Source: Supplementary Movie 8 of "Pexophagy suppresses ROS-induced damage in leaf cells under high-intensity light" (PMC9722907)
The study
The authors use confocal microscopy of Arabidopsis leaf mesophyll cells to study how autophagy deals with peroxisomes under light, comparing wild type with the autophagy mutants atg2 and atg7.

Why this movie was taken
It belongs to a FRAP (fluorescence recovery after photobleaching) experiment on ATG18a-GFP at peroxisome aggregates. The plant is an autophagy mutant; Movies 8 and 9 cover atg2 and atg7, so this is probably atg2, but its own legend was not available. Green is ATG18a-GFP, an autophagy protein that binds the lipid PtdIns3P; magenta is RFP-PTS1, a peroxisome marker. Bleaching used a 488 nm laser. The red circle presumably marks the bleached region. Single panel; the methods give one image per second, and the printed clock runs from 00:00 to 00:33, read here as minutes:seconds. The last frame is black with dimmed overlays, possibly an export fade. A scale bar is drawn; its length is not known.

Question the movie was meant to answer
How does the ATG18a-GFP signal behave over time in the bleached region?

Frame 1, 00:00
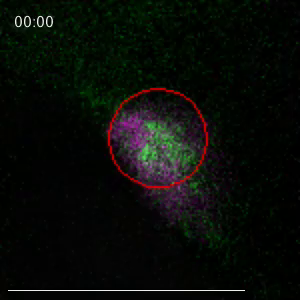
Leaf peroxisomes process photorespiratory glycolate and make hydrogen peroxide as they do so, so a mesophyll cell has to clear damaged ones, normally by wrapping them in a growing phagophore and delivering them to the vacuole. ATG18a helps by binding PtdIns3P on the forming membrane. In other work, its partner ATG2 transfers lipid to expand that membrane, while ATG7 drives the conjugation of ATG8 to it. In this mutant, probably atg2, clearance is blocked and peroxisomes gather in aggregates; loss of ATG2, ATG7 or ATG18a each has that effect in Arabidopsis [PMC3986517].

Here ATG18a has accumulated on such an aggregate: nearly all of the ATG18a-rich domain lies over RFP-PTS1 signal, but it covers only about two thirds of the peroxisome area inside the circle and leaves one flank poor. RFP-PTS1 is as strong under ATG18a as beside it, so ATG18a seems to sit on part of the cluster rather than in peroxisome-free gaps, though this noisy image cannot resolve membranes or depth. Peroxisome signal continues beyond the circle, with weaker ATG18a there. Fainter, diffuse GFP on one side may be a cytosolic pool or background.

The strong ATG18a-GFP inside the circle suggests the bleach has not yet happened. The bleach will ask whether ATG18a is held there or exchanges: recovery within seconds would mean unbleached molecules are arriving from elsewhere, whereas lasting darkness would mean a stably bound pool or little supply.

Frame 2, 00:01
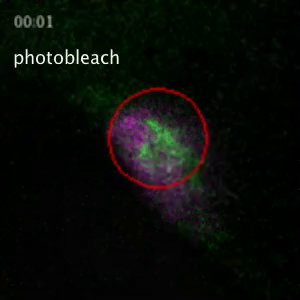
ATG18a has not visibly lost or gained its hold on the aggregate: although this frame is labelled "photobleach", ATG18a-GFP is still strong inside the circle, so the pulse is either just starting or not yet registered in the image. This frame therefore serves as a second look at the pre-bleach state.

The main ATG18a patches keep their places on the peroxisome cluster, and the aggregate itself does not drift over this second. ATG18a is densest in an oblique band that ends in a compact spot on the aggregate's inner side, with a second patch toward the ATG18a-poor flank; both were already there in the noisier first frame, so they are part of the starting pattern, although the fine strands within them are probably video smoothing. Free mesophyll peroxisomes often travel quickly along actin, so this stillness would fit a clustered, poorly mobile group, though one second is short. It does not show that individual ATG18a molecules are fixed, because a patch can hold its shape while its molecules bind and leave PtdIns3P.

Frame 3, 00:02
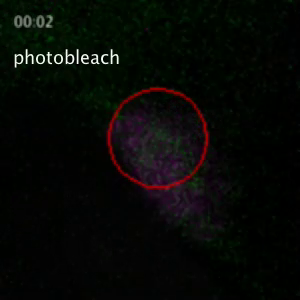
The bleach has now taken effect: ATG18a-GFP on the aggregate falls by about 70% within one second. The protein itself presumably still sits on its PtdIns3P-containing membrane, because the laser destroys the fluorophore and does not strip ATG18a off. The loss is deepest inside the circle but not confined to it: ATG18a-GFP in the adjoining part of the aggregate and the denser diffuse GFP beside it also dim, by roughly a third to two fifths, while remaining visible. The laser's spread probably explains part of this, and mobile molecules bleached inside and then moving out could add to it.

The peroxisomes have not left. RFP-PTS1 still marks them inside the circle, at somewhat less than half its former level, while farther along the aggregate it is almost unchanged. That spatial restriction points to bleaching of RFP by the intense 488 nm light, not to focus shift or peroxisome loss.

Faint ATG18a-GFP remains where the patches were, either from incomplete bleaching or from very early exchange. This sets the baseline: any return must now come from the surviving bright pool, by binding from the cytosol or moving along membranes.

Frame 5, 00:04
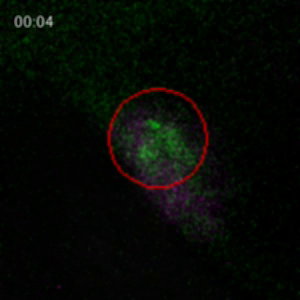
ATG18a is exchanging on the aggregate rather than being locked there: about a third of the lost ATG18a-GFP is back one second after the dark frame and about half after two, so unbleached molecules are probably replacing bleached ones as these let go of PtdIns3P. The signal rises across the whole ATG18a domain together, with its edge at most slightly ahead of its centre, and the fainter GFP around the domain inside the circle returns sooner, about 80% by now. A mobile cytosolic pool that refills first and is then captured at binding sites would give this order; slow spread along membranes from the rim would not. Reversible GFP blinking could contribute to so fast a return.

RFP-PTS1 does not brighten in parallel, which argues against a simple focus shift and fits matrix protein sealed inside peroxisomes that stay put. The peroxisomes thus seem to keep their binding sites while ATG18a turns over. One compact ATG18a spot now stands out at the edge of the patches, in the same place as the end of the pre-bleach band, so it is probably the same ATG18a-rich site reloading and not a structure that has moved in. If this is atg2, such exchange does not require ATG2.

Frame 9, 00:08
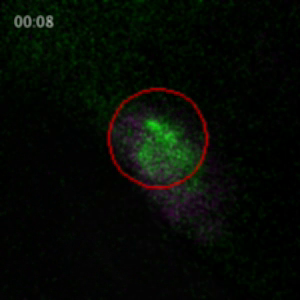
ATG18a keeps reloading onto the aggregate, and its binding sites appear to have survived the bleach. Over these four seconds ATG18a-GFP climbs gradually from about half to nearly nine tenths of what was lost, and the separate patches merge into a broader domain well above the surrounding cytosolic-looking signal. The fainter GFP around the domain inside the circle had already levelled off by about 00:05, so this slower build-up suggests molecules being caught on PtdIns3P-bearing membranes as bleached ones leave. The neighbouring part of the aggregate outside the circle also regains most of its GFP, which again points to a shared mobile supply. Continued gain makes brief GFP blinking a less sufficient explanation, though slower dark-state recovery is not excluded.

The compact spot stays at the same edge of the aggregate and ends brighter and continuous with the neighbouring patch, as before the bleach. That favours a persistent, ATG18a-rich site over a passing structure; perhaps PtdIns3P is denser or the membrane more tightly packed there.

RFP-PTS1 shows no matching recovery, although it still lies under the ATG18a domain, and one peroxisome-rich flank stays poor in ATG18a. ATG18a is therefore returning to particular parts of the cluster, not coating all its peroxisomes equally.

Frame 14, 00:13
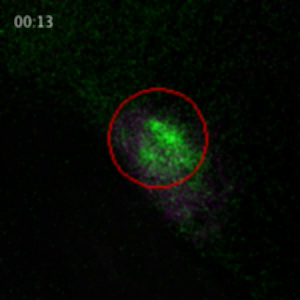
ATG18a loading onto the aggregate is reaching its limit: ATG18a-GFP gains only a little more after 00:08 and, from about 00:10, hovers near its pre-bleach level. Beside the compact spot, the neighbouring patch brightens within about a second and then holds with some flicker, so that spot and patch form a continuous ATG18a-rich band. The earlier "compact spot" therefore looks less like a separate structure and more like one end of this band, which lies where a similar band lay before the bleach and probably has more PtdIns3P or more closely packed membrane.

A near-complete return means that little of the visible ATG18a was permanently held there, although display intensities and possible GFP dark-state recovery keep this approximate. The slowing is therefore more likely a balance between arriving and departing molecules than a limiting bright supply, and diffuse GFP outside the circle shows no obvious depletion.

RFP-PTS1 still shows no recovery, and the flank remains poor in ATG18a. The peroxisome cluster stays put, so renewed ATG18a binding has not visibly led to its removal, as expected in a mutant blocked in autophagy.

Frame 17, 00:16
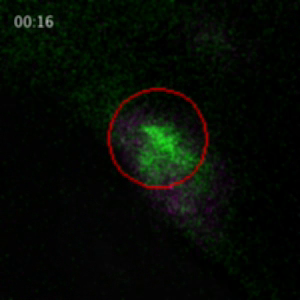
ATG18a binding on the aggregate now looks close to a steady state: over these three seconds the ATG18a-rich domain shows no clear overall gain, though its shape changes. Molecules are probably still exchanging, with arrivals roughly matching departures, but a plateau cannot reveal that turnover directly.

The bright band moves slightly deeper into the domain and ends broader and more wedge-shaped, while a patch facing the peroxisome-rich flank rounds up briefly and then blends back. The brief patch is within frame-to-frame flicker. The band's shift could reflect membranes jostling as the cytoplasm streams, or a slightly different focal plane; it need not mean new phagophore growth.

RFP-PTS1 on the flank stays dim and largely in place. A faint RFP-PTS1-like signal appears well away from the cluster over the last two seconds, perhaps a peroxisome entering the focal plane, which would fit a more mobile population outside the aggregate. A focus change could also produce it.

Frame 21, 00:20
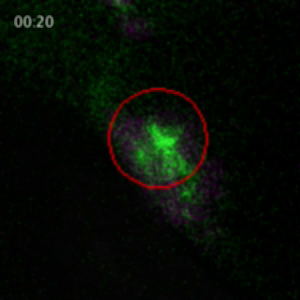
ATG18a stays bound at about the same overall level, but the structures carrying it are rearranging. The band condenses into a brighter core, while the domain on the side away from the compact spot thins and leaves a small separate patch in the latest second. A new ATG18a spot just outside the circle persists for all four seconds and brightens. That part of the aggregate lost only some of its GFP in the bleach and had refilled before the spot appeared, so ordinary recovery does not explain it; membranes probably shifted or moved into focus, and the changes inside the circle may have the same cause. RFP-PTS1 continues beneath the core as well as on both sides, so ATG18a overlies peroxisomes here and does not simply fill gaps between them.

Away from the cluster, a body carrying RFP-PTS1 and a GFP-positive spot crosses the field over successive seconds, and by 00:20 its GFP-rich part has separated and is leaving view. That part shows RFP-PTS1 as strongly as the rest, which strengthens the earlier guess of mobile peroxisomes outside the aggregate and suggests that one carries ATG18a, though autofluorescence could give signal in both channels. The aggregate shifts only slightly by comparison, so it is probably tethered or too bulky to be carried along.

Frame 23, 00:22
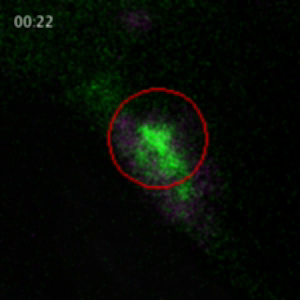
ATG18a remains at roughly its plateau level, while the membranes carrying it are still rearranging. The bright core lengthens into an oblique band, its inner end moving toward the separate patch while that patch blurs back into the domain. The ATG18a domain, the spot outside the circle and the RFP-PTS1 outline all move slightly toward the ATG18a-poor flank, by a few percent of the circle's width, so the cluster is partly shifting as a whole; the extra change in the band's shape suggests that it also deforms or tilts through the focal plane. A loosely packed group of peroxisomes and membranes nudged by streaming cytoplasm would behave this way.

The band now points toward the ATG18a spot just outside the circle, which persists, so the two may belong to one ATG18a-rich zone across the aggregate. RFP-PTS1 lies under the band as well as on the flank, without clear recovery.

The distant peroxisome-like body moves only slightly, a little farther from the aggregate, so the faster travel seen before 00:20 has paused. Its GFP-rich neighbour, which was ahead of it, has left the view; the remaining body shows little GFP, so any ATG18a outside the cluster was on that neighbour only.

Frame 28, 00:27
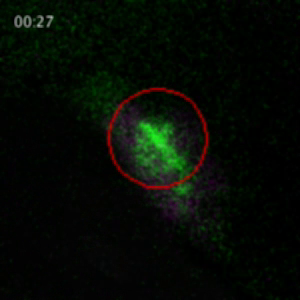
ATG18a holds its plateau on the aggregate: over these five seconds ATG18a-GFP rises by several percent and falls back, with no sustained gain or loss. It stands at or slightly above its pre-bleach level, so most of the visible pool appears exchangeable, within the limits of display intensities and changing focus. Bound molecules are probably still being swapped for new arrivals, which a plateau cannot show directly.

The oblique band is the most persistent ATG18a-rich site. It shortens into a thicker core, lengthens again and ends narrower, reaching almost to the spot outside the circle, which also stays. This strengthens the idea of one membrane zone running through the cluster, although the two are not clearly joined. The fainter domain beside the band is filled in again, so the thinning at 00:20 was probably a temporary membrane or focus shift, not lost binding.

RFP-PTS1 remains dim both under the band and around it, as expected if bleached matrix protein cannot be replaced quickly. The distant peroxisome-like body moves out of view by 00:25, while the aggregate shifts only slightly, again fitting a mobile population beside a restrained cluster.

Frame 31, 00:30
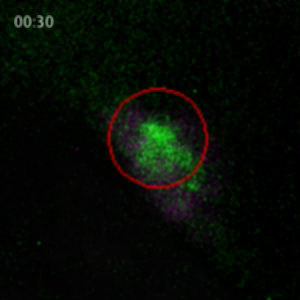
ATG18a stays at its plateau on the aggregate while the membranes carrying it spread out again. The sharp oblique band broadens over these three seconds into a wide ATG18a domain with a brighter core at its inner end. Only that core has kept its place. A band extending from it was present before the bleach and has sharpened and loosened since, so it is probably a recurrent arrangement, or view, of a deformable ATG18a-rich zone and not a rigid structure.

The band's outer end and the ATG18a spot beyond the circle both shift sideways in the same direction, away from the ATG18a-poor flank, while the core barely moves. The spot travels about a tenth of the circle's width, and so returns most of the way to where it lay when it appeared. Their shared movement favours a physical link between them within a deformable cluster, though a tilt through focus could mimic it.

The denser patch of diffuse GFP beside the aggregate fades by 00:30 without a matching gain on the aggregate. It therefore probably moved with the cytoplasm or left focus, rather than being drawn into binding. RFP-PTS1 still shows no clear recovery in or around the domain, and the peroxisomes remain clustered.

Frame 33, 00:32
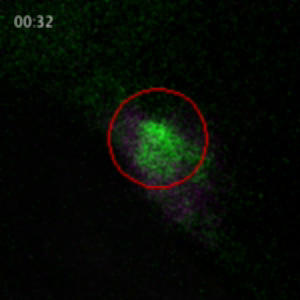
ATG18a remains loaded on the aggregate to the end of the usable recording, at close to its pre-bleach level and with no further sustained gain. The inner end of the core tightens into a cap at 00:31 and relaxes by 00:32, a change within the usual flicker, while the broader domain stays filled. The quick early return, half complete in about two seconds, followed by this long plateau fits a mobile ATG18a pool binding reversibly to lasting membrane sites, although the exchangeable fraction still needs raw, corrected intensities.

The domain's outer lobe dims, and the ATG18a spot beyond it loses its compact form, leaving diffuse signal. Their joint change, with the core retained, fits one side of a deformable cluster tilting out of focus, so it weakens my case for a physical link between them and for the spot as a fixed site.

RFP-PTS1 still lies under the domain, on its ATG18a-poor flank and beyond the circle, without clear recovery. The peroxisomes thus remain clustered while ATG18a has been replenished, with no visible clearance in these seconds.

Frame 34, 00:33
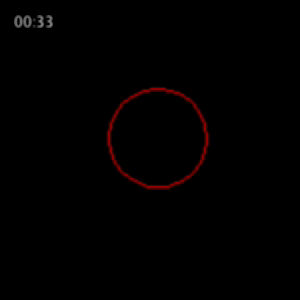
The cell gives no biological evidence at this last time point: ATG18a-GFP, RFP-PTS1 and the diffuse GFP elsewhere all vanish together within one second, leaving only the overlays. Protein release or peroxisome clearance would not blank two separate markers across the whole field at once, so this is most likely an empty or faded export frame, and 00:32 stands as the endpoint.

By then the movie had answered its question. ATG18a-GFP on the aggregate fell by about 70%, regained half of that loss in about two seconds and levelled off near its pre-bleach display level by about 00:10, eight seconds after the dark frame, while the peroxisomes stayed clustered and RFP-PTS1 stayed below half. The simplest reading is that ATG18a cycles between a mobile pool and lasting binding sites, presumably PtdIns3P-bearing membrane, even though this mutant cannot complete autophagy. Recruitment therefore seems to remain dynamic while later steps are blocked. Wild-type recovery would show whether the mutation alters that exchange.

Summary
Leaf peroxisomes damaged during photosynthetic metabolism are normally enclosed by a phagophore and delivered to the vacuole. In this autophagy mutant, probably atg2, peroxisomes marked by RFP-PTS1 remain clustered, and ATG18a covers part of the cluster, presumably on PtdIns3P-bearing membrane (00:00–00:01). Bleaching removes about 70% of ATG18a-GFP within the circle by 00:02 and dims the neighbouring pool less, while the aggregate stays. ATG18a-GFP regains about a third of the loss by 00:03 and half by 00:04, in its earlier pattern, so the binding sites probably survived and drew unbleached protein from a mobile pool. Loading slows and reaches the pre-bleach level at about 00:10–00:13, then flickers around it. From 00:16 to 00:32 the ATG18a-rich domain sharpens into bands and broadens again, and the cluster shifts slightly to one side and back, probably through membrane jostling or focus shifts. RFP-PTS1 drops below half inside the circle and does not recover, as expected for matrix protein sealed inside peroxisomes. No clearance is visible. The blank frame at 00:33 carries no biology.

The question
ATG18a-GFP is lost from the bleached region and then returns quickly and almost completely, so ATG18a is most simply exchanging on the aggregate. The return has a half-time of about two seconds in display intensity. The key frames are 00:01 (before loss), 00:02 (dark), 00:03–00:04 (early return), 00:08–00:10 (slowing gain) and 00:10–00:32 (plateau). GFP around the domain inside the circle refills sooner than the domain, which fits cytosolic supply followed by capture. Absence of parallel RFP-PTS1 recovery argues against focus alone, although GFP dark-state recovery may contribute. A true half-time and mobile fraction need raw, background-corrected intensities, an unbleached reference and several aggregates. Movie 9, the companion FRAP movie and probably atg7, also shows ATG18a-GFP brightening after the bleach, but there as a closed shell around a peroxisome-like sphere instead of patches. Without wild type, neither movie can show whether the mutation alters exchange.

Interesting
First, recovered ATG18a matches its pre-bleach mean (up to 10% above it at 00:24–00:26) and is more concentrated in a band (00:16, 00:27 versus 00:00). Laser-induced oxidation might recruit extra ATG18a. Confidence is low, since focus, movement and video processing could do this. Test with raw z-stacks, graded laser doses, a hydrogen peroxide sensor and a PtdIns3P-binding-deficient ATG18a.

Second, ATG18a returns to particular zones over the peroxisomes, while one flank stays poor in it (00:04–00:16). RFP-PTS1 is no weaker under ATG18a than beside it, so peroxisomes may differ in damage or PtdIns3P; ATG18a filling gaps between them is less likely, though unresolved membranes leave it open. The pattern is moderately certain, its cause is not. The patchiness fits the authors' legend for Movie 6, where ATG18a targets but does not surround the aggregate in atg2. Test with a PtdIns3P sensor, a peroxisomal membrane marker and correlative electron microscopy.

Third, peroxisome-like bodies, one of them GFP-positive, cross the field near the aggregate and leave view (about 00:16–00:25) while the cluster shifts only slightly. Aggregated peroxisomes may be tethered or uncoupled from actin. Confidence is low with so few bodies and possible focus drift. Test by tracking many peroxisomes with labelled actin, with and without latrunculin.

